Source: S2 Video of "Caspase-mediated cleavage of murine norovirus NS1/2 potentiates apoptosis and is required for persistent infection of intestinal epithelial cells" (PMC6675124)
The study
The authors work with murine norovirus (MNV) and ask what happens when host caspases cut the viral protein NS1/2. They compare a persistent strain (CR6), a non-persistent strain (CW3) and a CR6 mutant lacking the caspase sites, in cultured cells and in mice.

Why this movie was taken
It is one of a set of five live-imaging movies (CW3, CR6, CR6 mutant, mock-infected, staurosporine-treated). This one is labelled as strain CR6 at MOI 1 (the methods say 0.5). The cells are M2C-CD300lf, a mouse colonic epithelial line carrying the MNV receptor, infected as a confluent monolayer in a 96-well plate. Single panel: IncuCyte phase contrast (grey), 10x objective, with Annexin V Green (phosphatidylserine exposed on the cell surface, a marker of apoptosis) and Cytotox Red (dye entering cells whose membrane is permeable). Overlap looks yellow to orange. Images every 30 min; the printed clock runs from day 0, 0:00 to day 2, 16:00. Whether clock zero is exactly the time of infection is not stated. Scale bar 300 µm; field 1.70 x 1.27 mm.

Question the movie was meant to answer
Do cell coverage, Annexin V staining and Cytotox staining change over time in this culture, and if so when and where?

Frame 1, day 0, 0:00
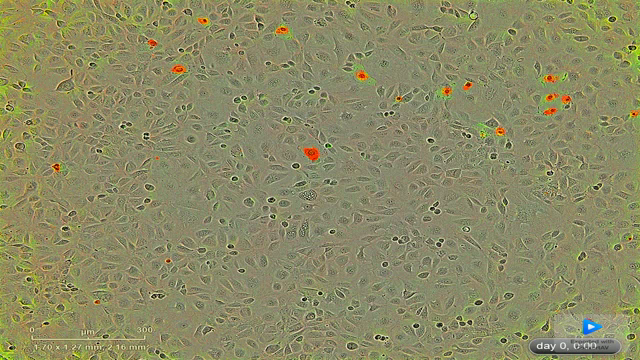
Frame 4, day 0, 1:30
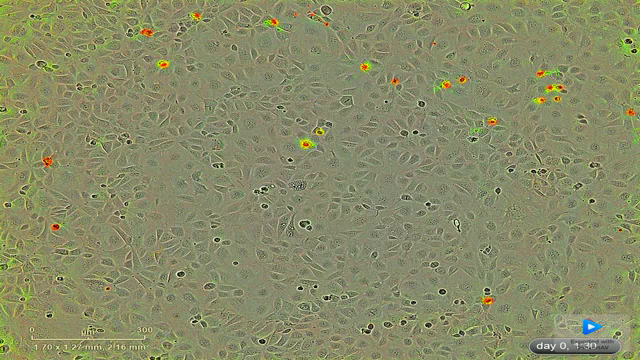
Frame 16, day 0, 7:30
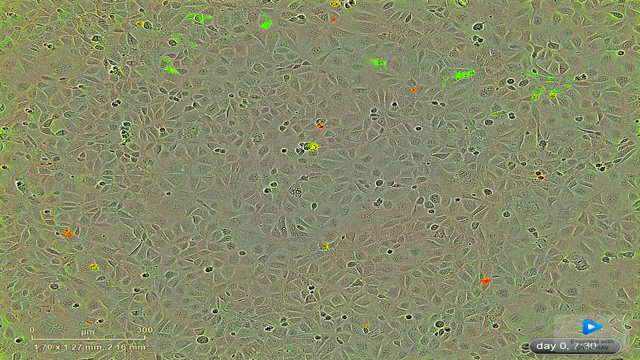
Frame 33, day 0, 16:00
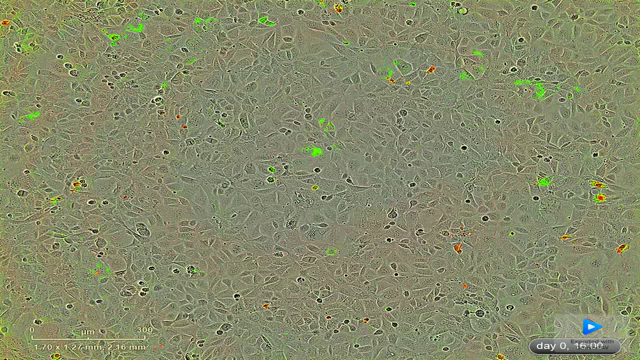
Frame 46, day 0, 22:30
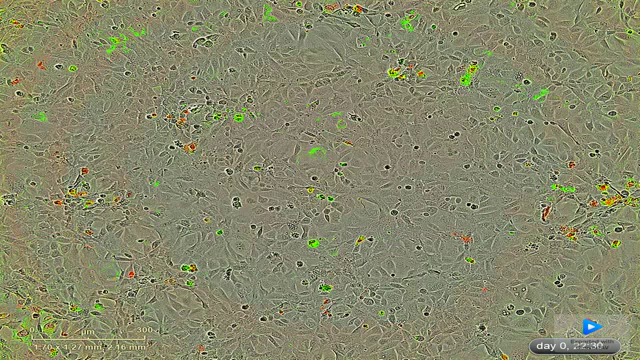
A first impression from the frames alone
Early corpses lose Cytotox within hours inside a living sheet, while many late corpses keep it for more than a day. Seen: many cells that were Cytotox-positive at clock zero become Annexin-only by about 7:30-11:00. Many left-side corpses labelled by day 1, 3:30-6:30 still hold Cytotox at day 2, 16:00, when few living neighbours remain. Inference: living epithelium may help strip or digest corpse nuclear material, for example by engulfment, and this clearance may fail once most neighbours are dead. Established knowledge: epithelial cells can act as non-professional phagocytes. Alternatives are a different kind of corpse (handling damage versus infection), nuclease differences, or changing dye supply and display scaling.

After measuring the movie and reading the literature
Early corpses fade fast; late infected corpses linger
In one movie of norovirus-infected mouse gut cells, the few cells already dead at the start lose their dead-cell dye within hours while many cells dying later keep it for a day or more, but control movies show that having living neighbours is neither enough for fast loss nor needed for loss.

First, what cannot be settled: these are rendered composites without an infection marker, uptake inhibitor or depth, so the cause of dye loss is untested.

The pattern itself is real in CR6. Of 26 corpses red at the start, none is traced to the end and the median time to half red is 4.5 h (17 recorded half-losses; 4.5-6.5 h when re-baselined after the first frames). Of 520 tracks beginning at frames 41-80, only 86 show half-loss and 254 reach the last frames. Clumping makes late tracks imperfect, but single red bodies can be watched on almost bare plastic for more than a day.

Some early corpses look engulfed. The central one is compact until frame 20, then its Annexin label spreads and becomes a crescent in a large flat cell; the upper-right group turns into patches among neighbours. This is suggestive, not general: after red loss, green remained for 11 of 20 early CR6 tracks, but only 4 of 21 in CW3, 1 of 5 in Δcasp and 3 of 10 in mock, and staurosporine bodies also stay green (93 of 184) with hardly any neighbours. Turning green-only is therefore not evidence of engulfment by itself. Uptake of dead cells by confluent epithelial cells within hours is already documented.

The claim that clearance fails because neighbours die meets two contrary controls. In CW3 and Δcasp the sheets stay intact, yet late corpses fade slowly (medians 9.5-17 h, 431 tracks) and more slowly than early ones (p=0.0005 and 0.011). In staurosporine, immobile bodies lose most of their red over about 24 h without living neighbours (158 positions), a fall that the source paper plots in Fig 10A. Living neighbours are thus neither sufficient for fast loss nor needed for loss. Some support survives: within CR6, corpses on ground that became bare kept red more often (p=0.0025), and late CR6 retains more than late CW3 and Δcasp; but clumping differs and the bare-ground effect is absent at onset 71-80.

I favour corpse type and setting as the main difference, with neighbour loss as a possible contributor. Against me: clumping matters in CW3 but not significantly in Δcasp, and mock corpses re-baselined take 7.5-12 h (n=7), so infected corpses are not shown to be specially resistant.

A modest caution follows for these five movies: Cytotox area is not a cumulative death count, because corpses lose the dye at different rates.

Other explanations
(1) First reader's version, clearance fails because neighbours are gone: about 15% as main cause, 35% as contributor. For: CR6 corpses on ground bare 10 h later retained more (20 h survival 0.94 of 46 versus 0.65 of 105, onset f51-60; overall p=0.0025); late CW3 and Δcasp retain less at 20 h (0.35, 0.43; n=144, 287) than CR6. Against: no such difference at onset f71-80 (0.75 of 22 versus 0.83 of 24); bare-area corpses are more clumped in most cohorts; slow loss in intact sheets; staurosporine bodies lose red without neighbours (62 to 17 from f42 to f91, n=158 positions, green 53 to 46) and faster than CR6 (p=0.0005).
(2) Intrinsic loss of stained DNA, dye release or bleaching: about 30% for early corpses, likely for staurosporine. For: the staurosporine loss and the non-specific green remainder. Against as sole cause: staurosporine is slower (13.5 h), and late CR6 corpses stay red under the same schedule, although bleaching of differently stained corpses is not excluded.
(3) Different corpse type at the start (seeding or handling damage): about 50% as contributor; all movies begin with some; not separable.
(4) Transient permeability and survival: about 10%; the compact shrunken stage argues against it.
(5) Display or tracking artefact as the whole effect: about 5%.

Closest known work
Nearest: PMC7864402 (passages opened). Confluent epithelial and mesenchymal layers engulf added necrotic homotypic cells within 1-4 h, epithelial more, with crescent-deformed host nuclei. Same: dead homotypic cells entering a living sheet in hours. Differs: fixed-time stains, heat-killed cells, no virus, no dye half-life.
PMC6695441 (passages opened): 21 normal tissue lines can do it; human and rat, no virus.
PMC10837083 (passages opened): mouse intestinal epithelial monolayers and neonatal gut engulf starved or Salmonella-infected enterocytes, uptake scored at 2 h; closest tissue, bacterium instead of norovirus.
PMC5712531 (passages opened): review; non-professional uptake can be slower, and efficiency may depend on how death was induced.
PMC12345152 (abstract in search only): macrophages engulf human-norovirus-infected enteroid cells.
What is left as new: only the dye-retention times for early, late and staurosporine corpses in these movies, and the apparent uptake in this line.

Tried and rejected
First tracking pass counted green leakage and scale-bar text as red; repeated with correction. A crop sheet was washed out by a plotting error. 'Green left after red loss' was tried as a sign of engulfment and rejected as non-specific: staurosporine 93 of 184. 'Fast early loss also in mock' was weakened by re-baselining. The fixed-position fall in CW3/Δcasp after f80 (54-63 to 23-30) shrinks with a wider window (57-65 to 43-49), so corpse movement explains much of it. Bare ground as a predictor is confounded with clumping and lost tracks. Three searches for viability-dye loss in dead mammalian cells found no close match.

